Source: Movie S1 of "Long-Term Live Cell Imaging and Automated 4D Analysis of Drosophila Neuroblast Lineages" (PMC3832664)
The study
The authors dissociate brains of third-instar Drosophila larvae, plate the neural stem cells (neuroblasts) on coated glass, and film them and their progeny for many hours. Type II neuroblasts are thought to produce intermediate neural progenitors (INPs).

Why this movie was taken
It follows one type II neuroblast lineage in culture with two polarity markers. Green is Baz(S151A.S1085A)::GFP, a non-phosphorylatable Bazooka/Par3 used as the apical marker; red is mCherry::Pon-LD, the basal marker. Both are UAS transgenes; the driver is not stated for this movie. It is a single panel, a spinning-disk confocal recording; the methods describe maximum projections of deconvolved stacks (1 µm steps), one every 3 min. The printed clock (0 to 7.11 s) is not real time: it fits 0.03 s per frame, so 238 frames would cover about 11 h 51 min. The printed 20 µm scale bar may also be miscalibrated, as it makes the cells look implausibly large.

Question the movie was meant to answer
Where are the two markers in the cells of this lineage over time, which cells receive them at division, and what do those cells do afterwards?

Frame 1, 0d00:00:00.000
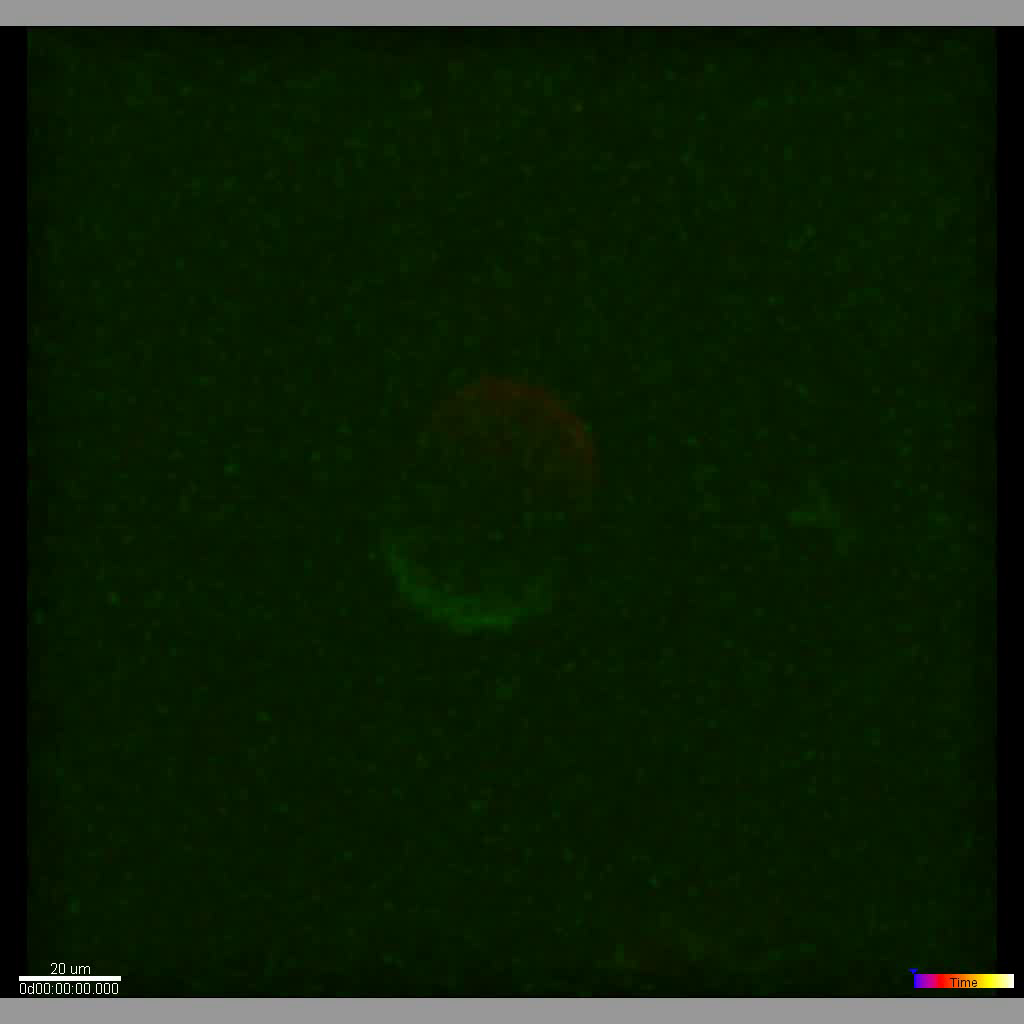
The cell filmed here is a type II neuroblast, isolated from a larval brain, whose job is to divide unequally again and again. In such neuroblasts, Bazooka/Par3 works with Par-6 and aPKC at the apical cortex. aPKC phosphorylates basal determinants such as Numb, and Miranda with its cargo Brat, driving them off the apical membrane. Pon, the adaptor that helps localise Numb, gathers basally too, and its localisation domain serves here as the basal marker. The spindle normally aligns with this axis, so the large apical daughter remains a neuroblast while the small basal one becomes an INP, which matures and then divides several times itself. The movie asks who inherits each marker and whether progeny rebuild the axis.

The neuroblast is already polarised: Baz::GFP forms a crescent at one pole and Pon-LD a fainter cap on the opposite cortex, with little of either between them. Because neuroblasts usually segregate these proteins this sharply only in mitosis, it is probably in prometaphase or metaphase; no furrow is visible, and without a DNA or spindle marker the stage is inferred. The overexpressed, non-phosphorylatable Baz may also hold the cortex more persistently than the native protein. No labelled progeny are distinguishable beside it yet.

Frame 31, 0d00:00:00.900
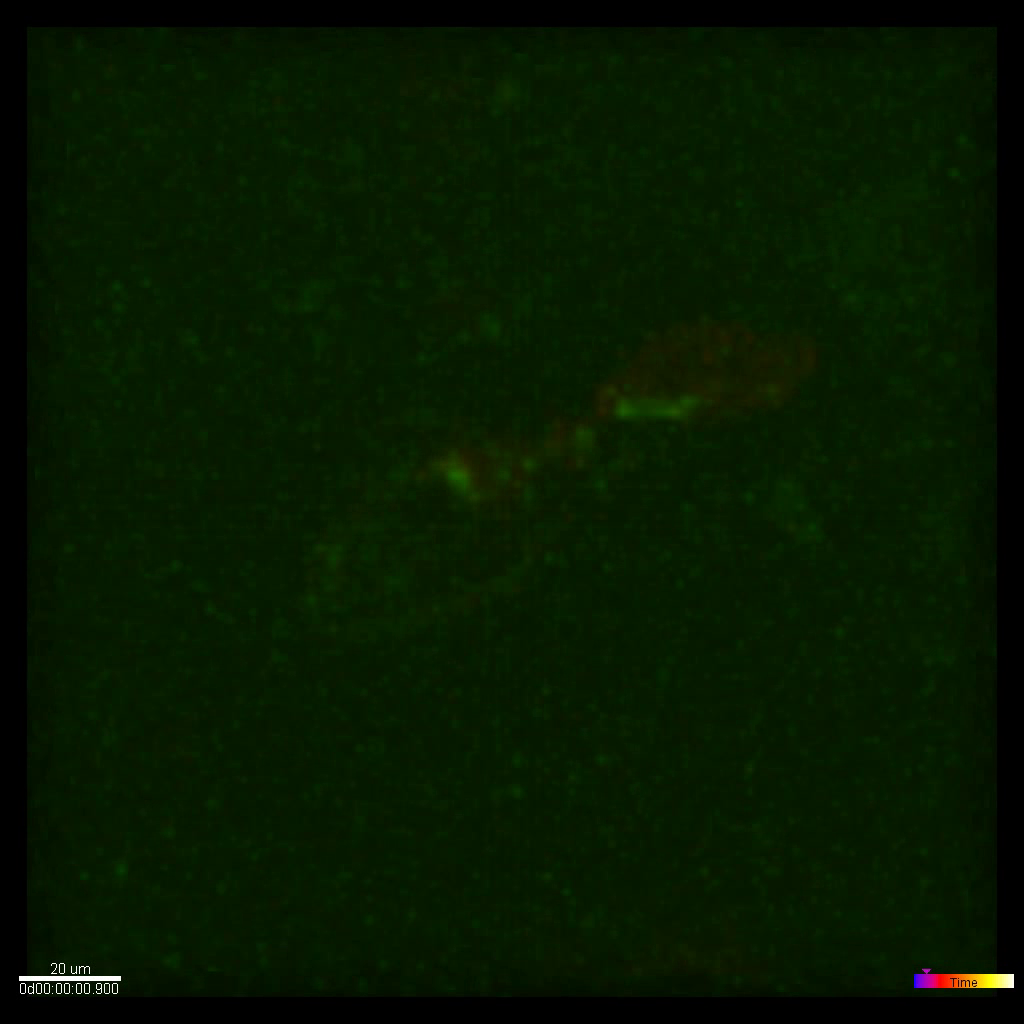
The neuroblast has divided, and its daughter inherits most of the Pon-LD, supporting the earlier reading that it was in mitosis. The two cells are already separate 3 real minutes after the first frame; the rest of the interval, nearly 90 minutes, is slower rearrangement. The strong Baz crescent is lost in the same step, leaving weak, patchy signal; in other neuroblasts the apical cap breaks into patches that spread toward the furrow at anaphase (PMC6524966). Pon-LD first rings the rounded daughter, presumably an immature INP, then gathers for about 20 minutes into a bright spot on its neuroblast-facing side, strongest about 9 minutes after cleavage is first seen, so it may mark the former cleavage site.

Baz then collects at that contact as the Pon-LD spot fades. From about 35 minutes the daughter's body moves away, but its near end stays on the neuroblast as a foot, and the neck between them thins to a beaded strand. Pon-LD runs from the body into the foot while the neuroblast has almost none, so this is probably the daughter's own adhesive process rather than a separate small cell; a stretched cytokinetic bridge within it cannot be excluded. Baz condenses in the foot and in a sharp bar along the daughter's near side. This mutant lacks its Par-1 phosphorylation sites, so it probably resists removal from the cortex, and the bar does not prove a rebuilt division axis.

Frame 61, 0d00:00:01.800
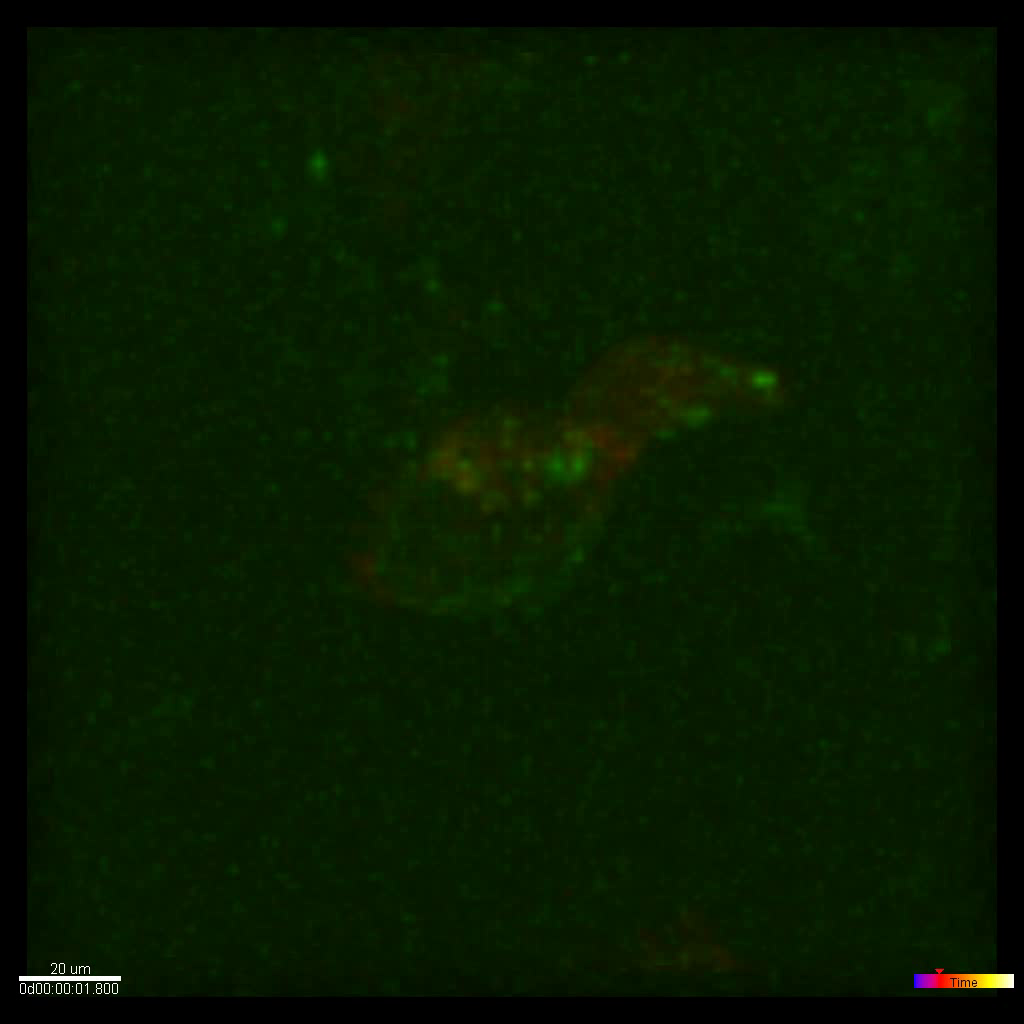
The daughter and neuroblast stay attached for another 90 or so real minutes, and the link between them shortens and thickens instead of breaking. The daughter's foot on the neuroblast fills out into a rounded body carrying both Pon-LD and Baz, which favours a broad adhesive process over a stretched cytokinetic bridge. Without a membrane or DNA marker, overlap with the neuroblast's own cortex cannot be excluded. The Baz clusters in the foot therefore probably mark its contact with the neuroblast.

The daughter's Baz bar breaks into clusters that shift toward the junction and, later, its far tip. Baz oligomerises, so these clusters may be mobile cortical assemblies at adhesive sites; they form no stable single pole.

In the last 15 minutes or so the neuroblast looks rounder, with a clearer Baz-labelled cortex and faint Pon-LD on the side away from its progeny. It may be rounding toward its next mitosis, but no strong crescent or furrow is visible.

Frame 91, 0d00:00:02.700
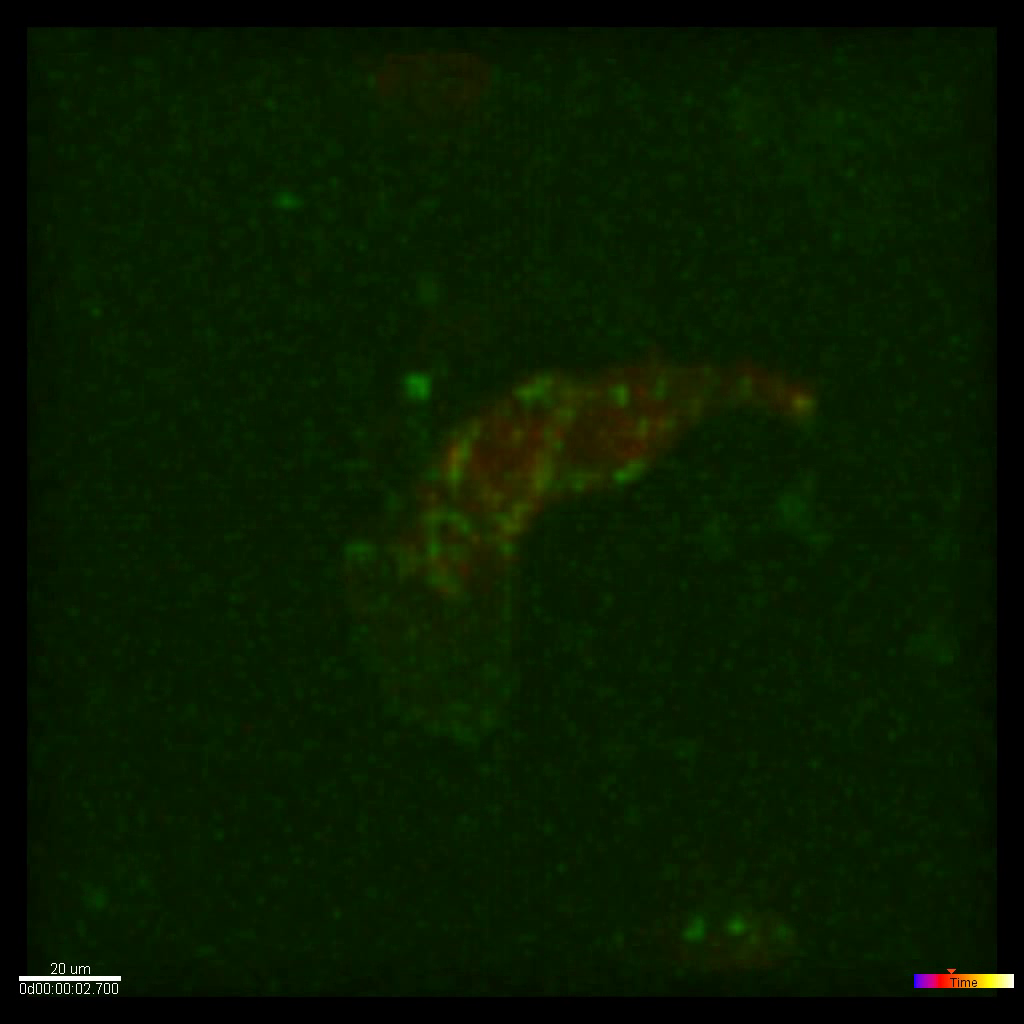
The neuroblast divides again, confirming that it was rounding toward mitosis. Within about 9 real minutes it becomes a sphere with a Baz crescent at the free pole, and over the next 6 minutes Pon-LD sharpens into a cap facing the older daughter. It cleaves in the following 3 minutes, about 3.25 h after the first cleavage, leaving a Pon-LD-ringed second daughter between neuroblast and first daughter. Budding on the same side shows that the axis is kept, although Baz weakens between divisions; in other neuroblasts, contact with the last-born daughter and centrosome-dependent cues both help preserve orientation (PMC6138640).

The older daughter's foot disappears within about 6 minutes as the neuroblast rounds. It was probably pulled back into the daughter, though it lies over the forming Pon-LD cap. After cleavage, Pon-LD again condenses on the new daughter's neuroblast-facing side, is strongest 3–9 minutes later, and then fades, so the pulse seen after the first division repeats.

Afterwards the neuroblast's Baz breaks into puncta and the cell elongates, while both daughters stay attached in a chain. A Baz line joins them within minutes of the birth, and clusters line the neuroblast contact, probably adhesive sites retaining this mutant protein. Neither daughter forms a stable crescent or divides, consistent with immature INPs.

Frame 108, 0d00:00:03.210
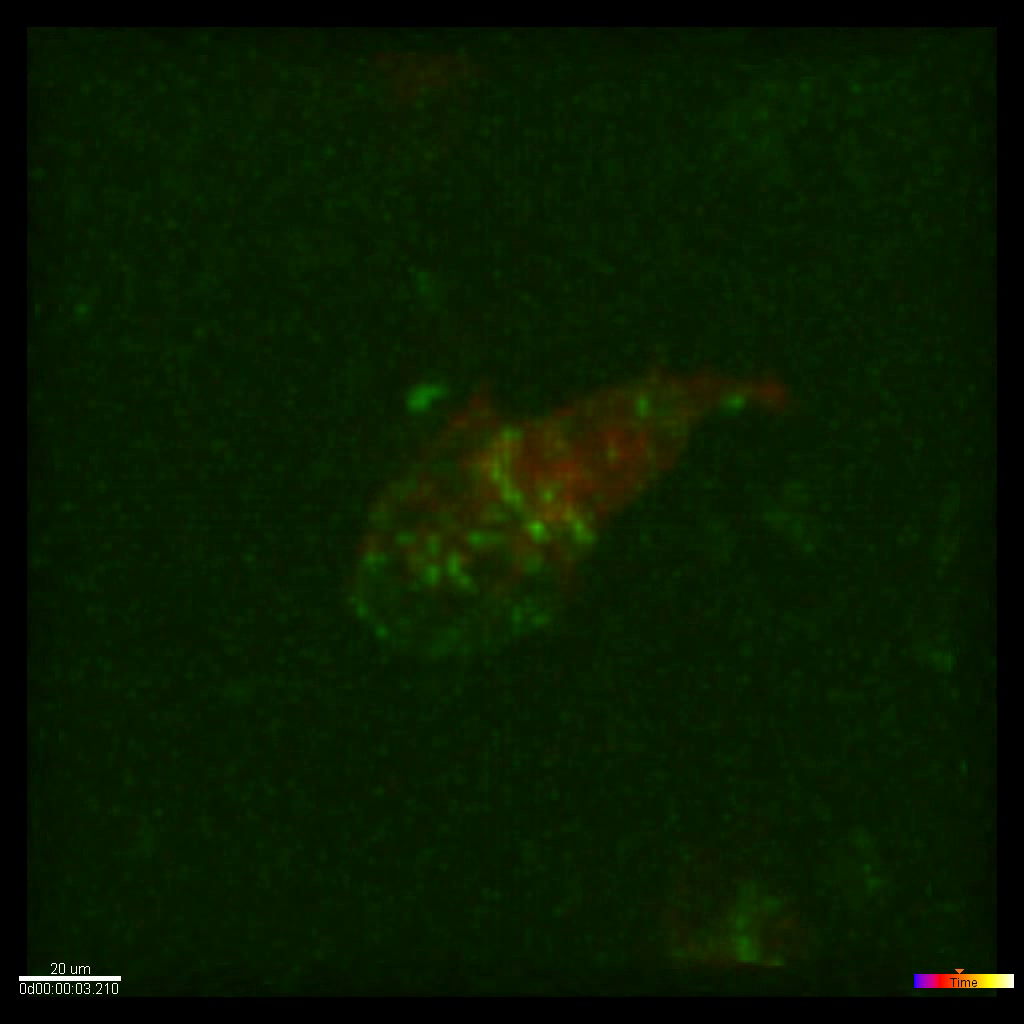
The lineage stays together and compacts over about 50 real minutes without dividing. The elongated neuroblast shortens and rounds as the bent chain straightens, drawing its progeny against its broad side. Cortical tension and cell-cell adhesion probably drive this. The neuroblast is about 2 h past its last cleavage and has neither a Baz crescent nor a Pon-LD cap yet, so its shortening could be either an interphase shape change or the start of rounding for mitosis.

Baz clusters spread across the neuroblast's daughter-facing half, while a scalloped Baz line sharpens at its border with the Pon-LD-rich progeny. This strengthens the idea that the mutant protein collects at contacts, although the projection cannot separate clusters inside the neuroblast from those where cells overlap. Both daughters were outlined by Baz until the last 10 minutes or so; now their shared border is hard to trace. They have probably rearranged or overlapped, since nothing shows that they fused. The older daughter keeps its tapered process, with a Baz cluster near the tip.

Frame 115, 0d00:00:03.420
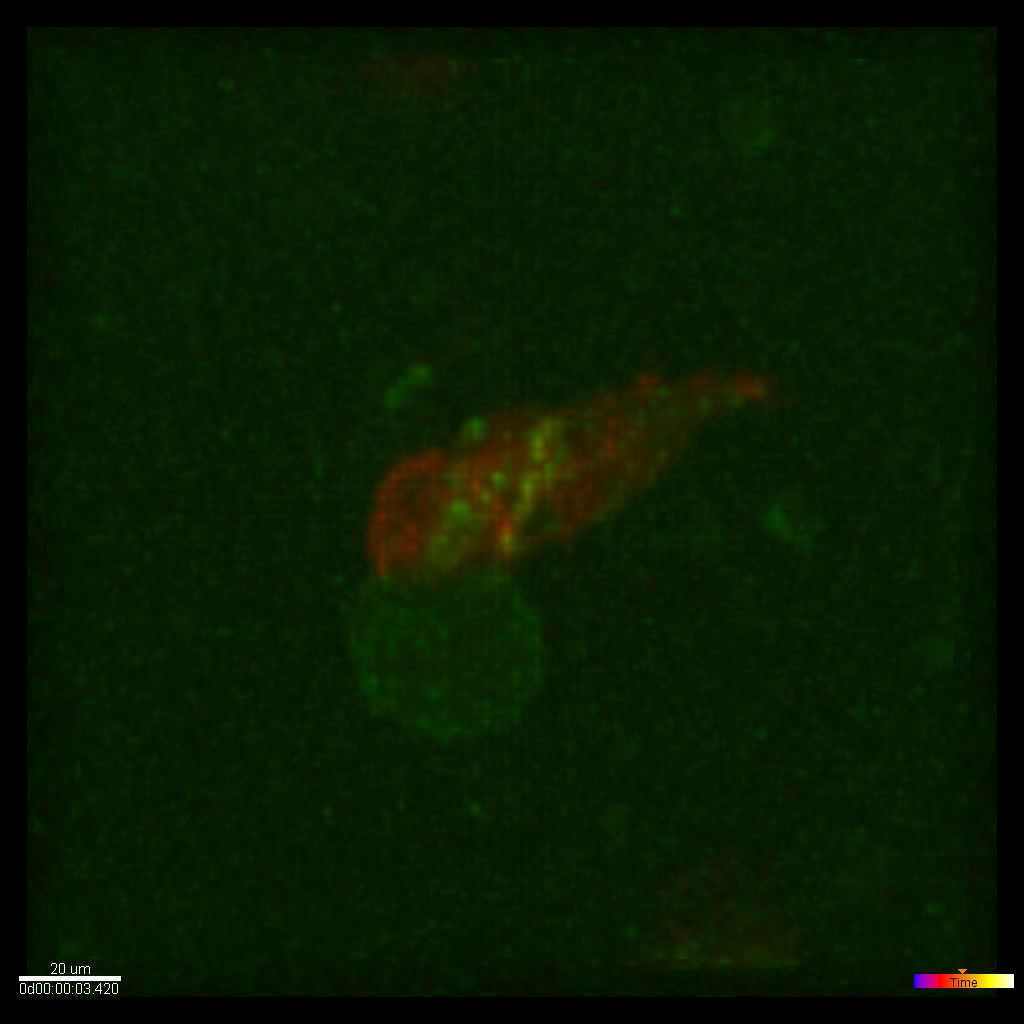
The neuroblast has divided for the third time, about 2.4 h after its previous cleavage, so its gradual compaction led into mitosis. For the first 10 minutes or so it still carries scattered Baz clusters. As these thin out, a Baz crescent strengthens at the pole away from the progeny and Pon-LD concentrates on the progeny-facing half. In other neuroblasts, actin-dependent cortical flows beginning near metaphase gather apical patches into a cap (PMC6524966), which may explain how scattered clusters become a crescent. Between the last two time points, 3 minutes apart, the cell cleaves: the neuroblast is a smooth sphere with faint Baz and almost no Pon-LD, while the new daughter takes the Pon-LD, strongest along its outer cortex.

The daughter again arises on the progeny side, so the axis persists. Baz clusters remain in the progeny region, probably at contacts, but projection cannot show which cell holds them.

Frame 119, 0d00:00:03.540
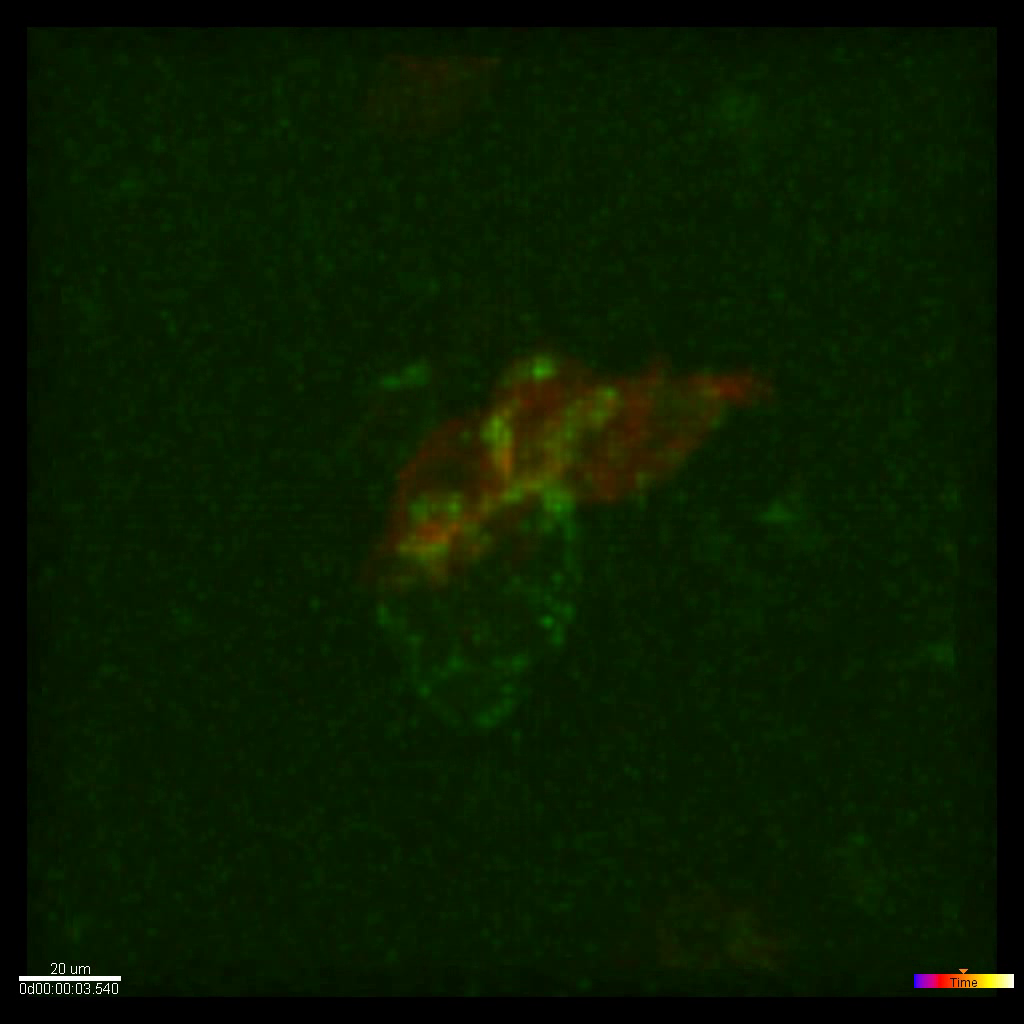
The neuroblast leaves mitosis and dismantles its polarised cortex, while its newest daughter settles against its siblings. About 3 minutes after cleavage, Pon-LD rings the whole rounded daughter, as expected once the furrow has sealed it off. Over the next 9 minutes the daughter flattens and its ring fades. Pon-LD brightens sharply beside the neuroblast, then weakens as Baz clusters gather there. The same brief spot followed both earlier neuroblast divisions, so the former cleavage site is more likely than chance overlap of membranes.

The neuroblast's smooth, faint Baz breaks into separate puncta instead of forming a crescent. Falling mitotic kinase activity probably releases the polarised cap, while Baz oligomers persist as clusters. By the end, more of these lie along the neuroblast's flanks and near the progeny, and its free end narrows as cortical rounding relaxes.

A sharp Baz bar also appears where the new daughter meets an older one, and a line forms along the neuroblast–progeny border, within minutes of birth. This again suggests that the mutant protein collects at contacts, probably adhesive ones, and need not mark a division axis.

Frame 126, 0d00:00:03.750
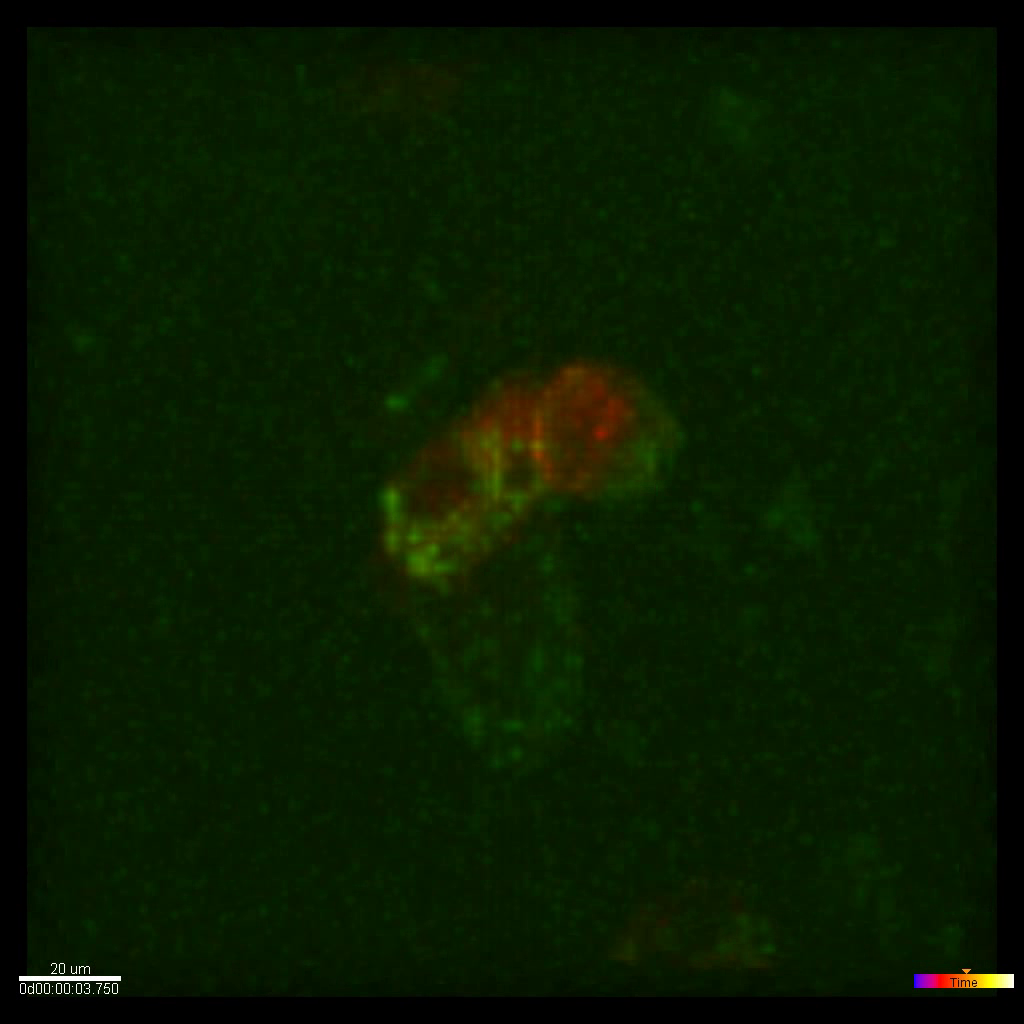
The older daughter rounds up and builds its own polarity axis, so it is probably a matured INP entering its first division, about 6 h after birth. Its tapered process retracts mostly within 3 minutes and is gone about 9 minutes later, leaving a near-sphere, as expected when rising actomyosin tension and reduced adhesion reshape a mitotic cell. Pon-LD first rings the cortex, then becomes strongest on the sibling-facing part, while Baz gathers at the opposite, free side. Contact retention cannot explain Baz on this free surface, so this looks like a genuine apical crescent. A matured INP would normally give its basal determinants to a ganglion mother cell, but no furrow is clear yet.

The neuroblast elongates, narrows toward its free end and keeps only faint, scattered Baz, consistent with interphase. Baz clusters in the neighbouring progeny regroup into a meshwork, strongest at the end of the cluster farthest from the rounding INP. These siblings do not round up, so the polarisation belongs to one cell rather than the whole lineage.

